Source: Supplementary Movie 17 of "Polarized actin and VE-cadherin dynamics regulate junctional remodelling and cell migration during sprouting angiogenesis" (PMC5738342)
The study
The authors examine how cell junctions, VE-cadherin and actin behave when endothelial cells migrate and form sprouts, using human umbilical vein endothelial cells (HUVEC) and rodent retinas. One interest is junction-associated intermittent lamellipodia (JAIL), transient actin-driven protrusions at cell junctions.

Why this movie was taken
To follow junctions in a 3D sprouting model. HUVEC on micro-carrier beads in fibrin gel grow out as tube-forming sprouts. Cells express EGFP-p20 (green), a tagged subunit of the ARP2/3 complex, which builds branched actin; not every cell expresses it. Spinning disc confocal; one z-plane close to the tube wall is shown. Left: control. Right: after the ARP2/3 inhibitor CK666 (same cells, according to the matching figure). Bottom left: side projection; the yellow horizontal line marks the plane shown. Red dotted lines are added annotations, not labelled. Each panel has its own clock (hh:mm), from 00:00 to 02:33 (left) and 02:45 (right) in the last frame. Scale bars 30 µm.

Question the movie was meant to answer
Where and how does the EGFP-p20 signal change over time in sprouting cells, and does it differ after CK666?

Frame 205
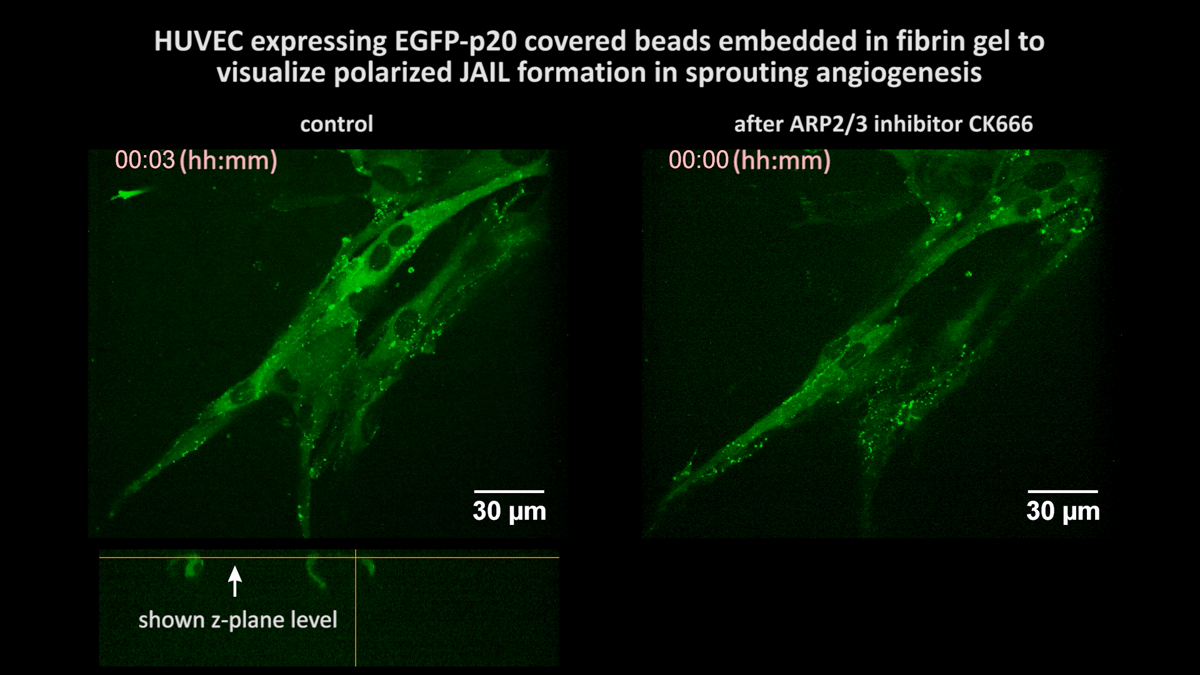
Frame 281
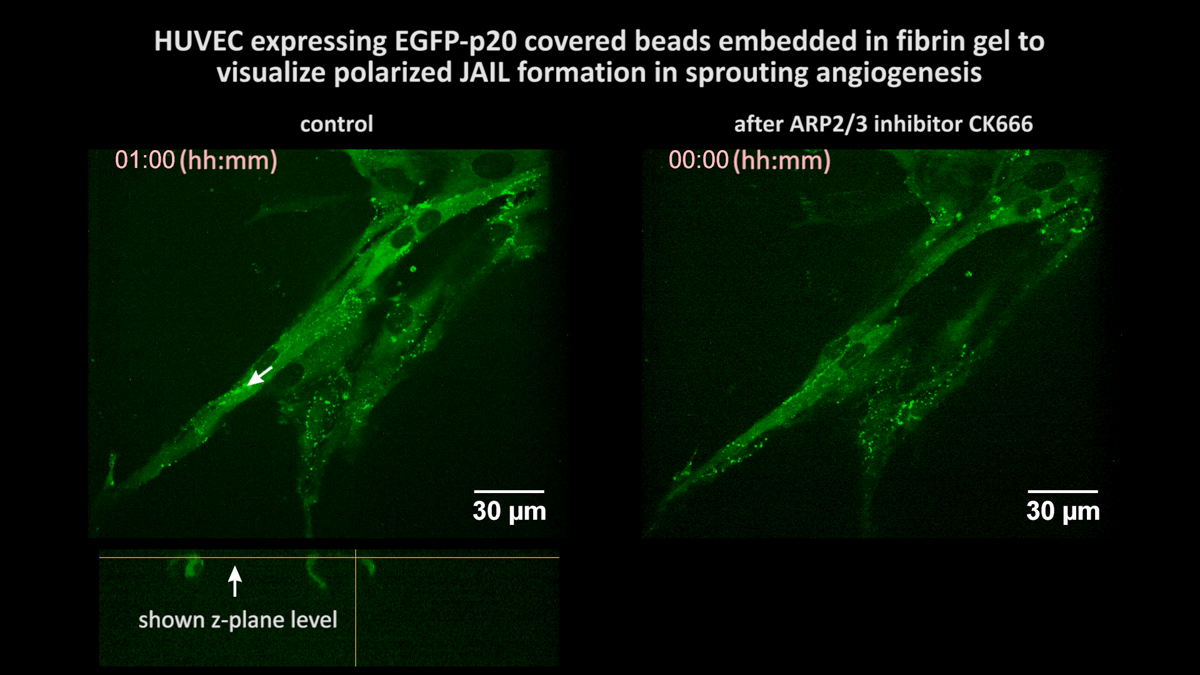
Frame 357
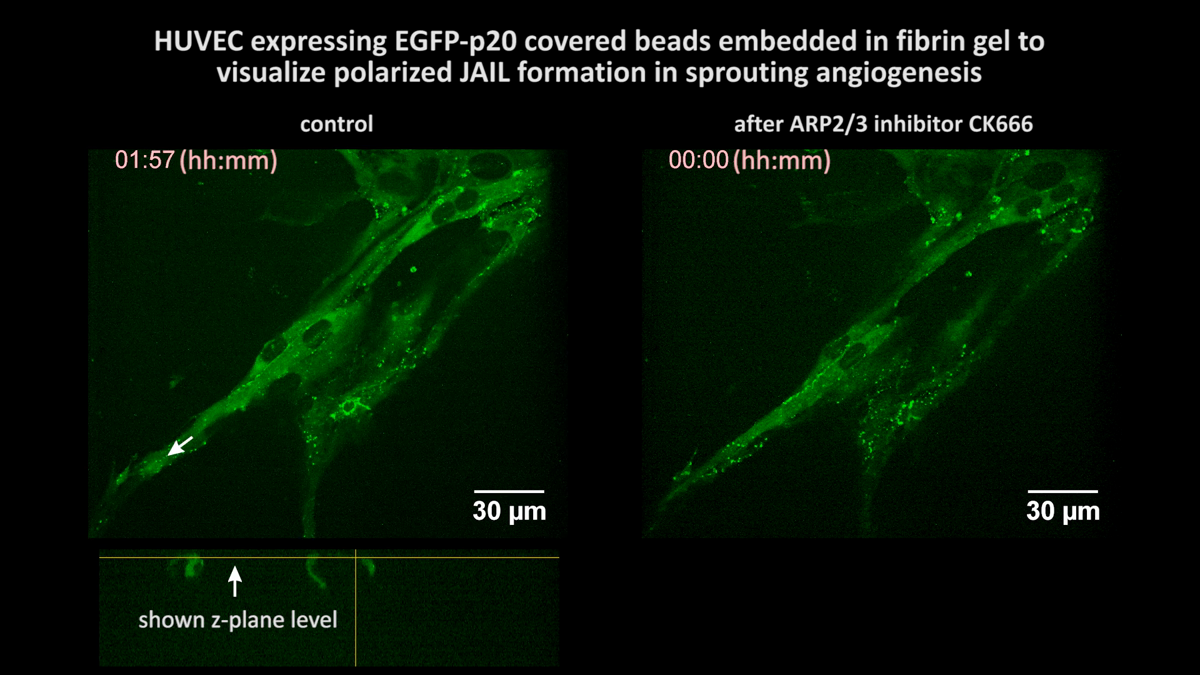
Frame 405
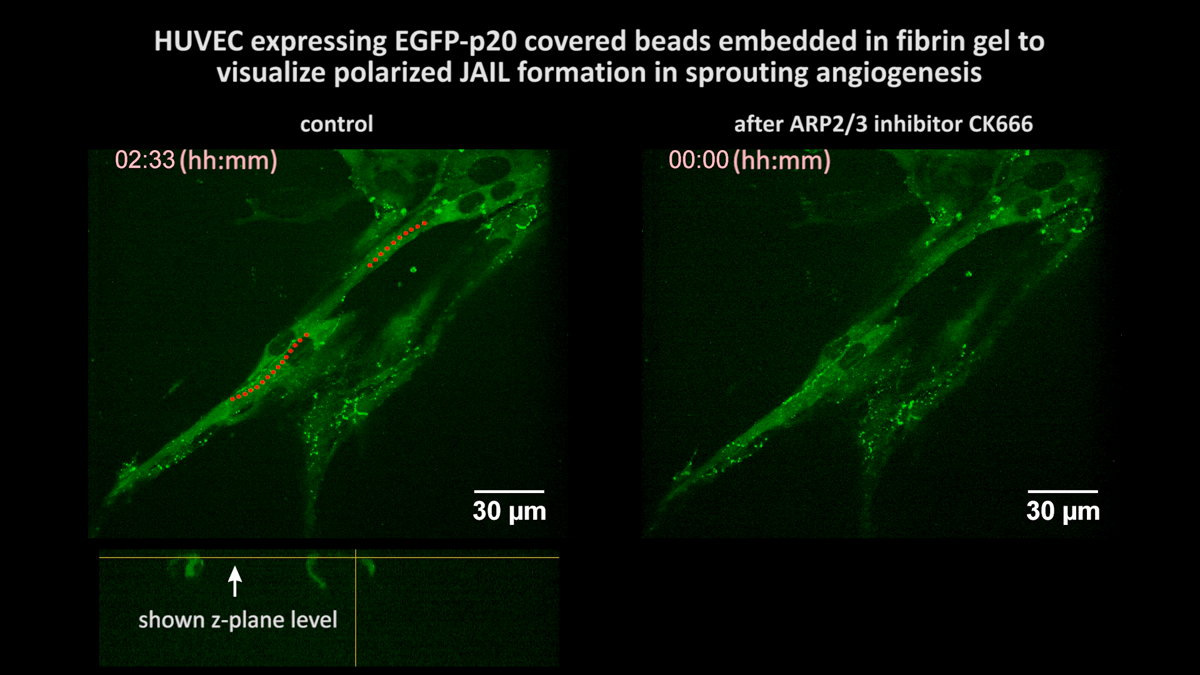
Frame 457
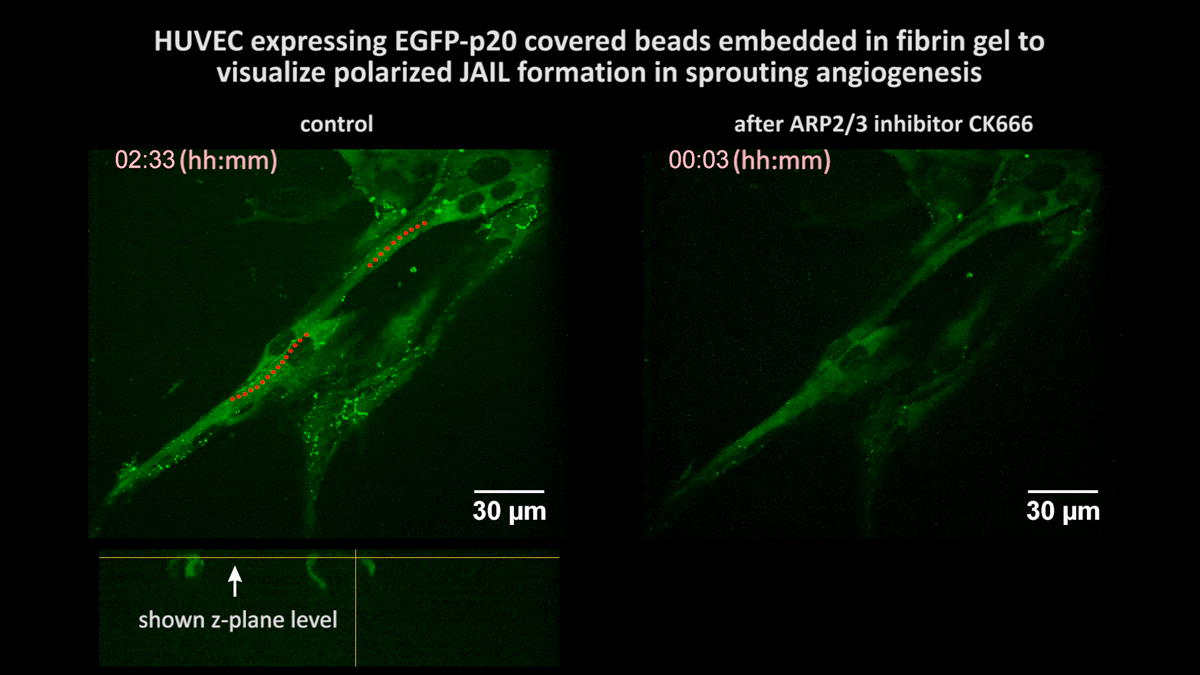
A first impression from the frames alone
Opposed movements within one strand start almost together, suggesting mechanical coupling between cells. Seen: the paired nuclei wait until about 00:18 and then move beadward; the second p20-rich patch gathers at the distal base at about 00:20, first shifts beadward, then reverses and advances tipward from about 00:48. A mid-strand nucleus later also moves tipward and the strand between the opposed nuclei thins. Inference: the beadward departure of one cell may pull on, then release, its neighbour, so that a change in junctional tension triggers the neighbour's tipward front. Two independent cells switching on by chance remains possible with one sprout.

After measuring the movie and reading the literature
Sprout cells pass each other; no pull shown
In one vessel sprout, two labelled cells travel back toward the bead and a front grows outward about 20 minutes later, most simply because neighbouring cells are passing each other; this single sprout gives no good evidence that one cell pulls on or releases the other.

Cells in a growing vessel sprout do not all travel outward. The first reader saw opposed movements in one strand and proposed that one cell pulled on and then released its neighbour. The tests that this needs, a perturbation, a membrane marker and more sprouts, do not exist here. What follows is one sprout in one plane.

The opposed movements are there, beyond drift. The paired nuclei rest, then leave beadward at 15 min (14-16). An outer p20-rich front turns tipward at about 36 min (28-41) and reaches 0.5 µm/min. A mid-strand nucleus, N, appears at about 84-90 min and moves tipward. The strand thins at two of three cross-sections.

They do not start together. The onsets lie about 20 min apart, and two random times in this recording fall as close in 26% of cases. The 48 min onset is the moment when an arrow was drawn. The supposed single patch has two edges: the inner keeps moving beadward up to 36 min, while the outer front reverses.

The first reader also missed a nucleus, D, inside that patch. It moves beadward from about 2-6 min, before the paired nuclei and in the same direction. So the paired nuclei did not set it moving. When they later slow, the tipward front does not change speed. Against my reading, D is slightly faster after they leave (0.24-0.30, then 0.32-0.33 µm/min), as a pull would predict, and a lagged signal remains possible.

Who owns the front matters. The source's Figure 9c outlines D's cell as one long spindle with its beadward pole beside the paired nuclei, which suggested one cell growing at both ends. But in the later CK666 panel the bright distal process runs into the cell around N, while D's cytoplasm tapers toward the bead. The simplest reading is therefore neighbours passing: D and the paired-nuclei cell beadward, N's cell tipward. This is inference from a later, drug-treated stage; early on, patch and front look continuous.

The source paper reports pole JAIL and invokes them for backward migration, and its scheme lets lateral JAIL allow relative displacement. Aortic-sprout tracking already shows forward, backward and U-turn cells with inferred interaction. Neither other movie opened gives a second case.

Verdict: opposed movement seen, near-simultaneous start not confirmed, coupling unsupported, finding ordinary.

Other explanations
1. Pull and release by the paired-nuclei cell, about 10%. For: order of events; D slightly faster afterwards. Against: D moves first; the inner edge does not speed up (0.14-0.17 before and after); the front ignores the later slowing; velocity correlation between them at zero lag is 0.01, peak +0.42 with the front leading, from about 28 autocorrelated steps, so weak either way.
2. One cell (D) extends at both poles or switches poles, about 20%. For: Fig. 9c outlines D as a spindle whose beadward pole lies in box 1; patch and front look continuous early; D slows (0.32 to 0.04 µm/min) as the front speeds up, velocities correlating at 0.72-0.84, though from shared slow trends. Against: the later CK666 geometry and the inner edge that does not reverse.
3. Contact-triggered repolarisation of the paired-nuclei cell, about 8%: its bright tipward lamella extends for 12-15 min, then withdraws; one event, no border marker.
4. Drift, focus or bleaching alone, <3%: debris fixed, directions differ. Focus does change N's visibility.

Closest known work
PMC6594931 (opened), nearest: aortic-explant sprouts with forward, backward and U-turn cells, half each way in isolated branches, and an inferred attraction between cells moving in opposite directions. Same: opposed movement and passing in one branch, interaction inferred from tracks. Differs: nuclei over hours, no ARP2/3 front. Left as new here: only the timing of one front relative to three nuclei in one sprout.
PMC6119192 (opened): junction-based lamellipodia in the direction of endothelial movement in zebrafish, with nuclei separating; no opposed-onset analysis in the passages read.
PMC6684320 (opened): Wnt5a-Cdc42-vinculin junctional mechanocoupling; supports coupling in general, not this trigger.
PMC4398973 (abstract only): intercellular forces in contact inhibition of fly hemocytes.

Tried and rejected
My first reading, that both annotated poles belong to cell D, was dropped to 20% after viewing the CK666 cells closely. My first statement that the distal edge's retraction slows when the paired nuclei leave was withdrawn: it holds only for the noisy outer edge, not the inner one. Blob tracking of D failed under the bright patch. The beadward-puncta tracker failed, and the CK666 track of D left the nucleus seen by eye; neither is used. The first debris search box missed. Point intensities did not settle ownership.

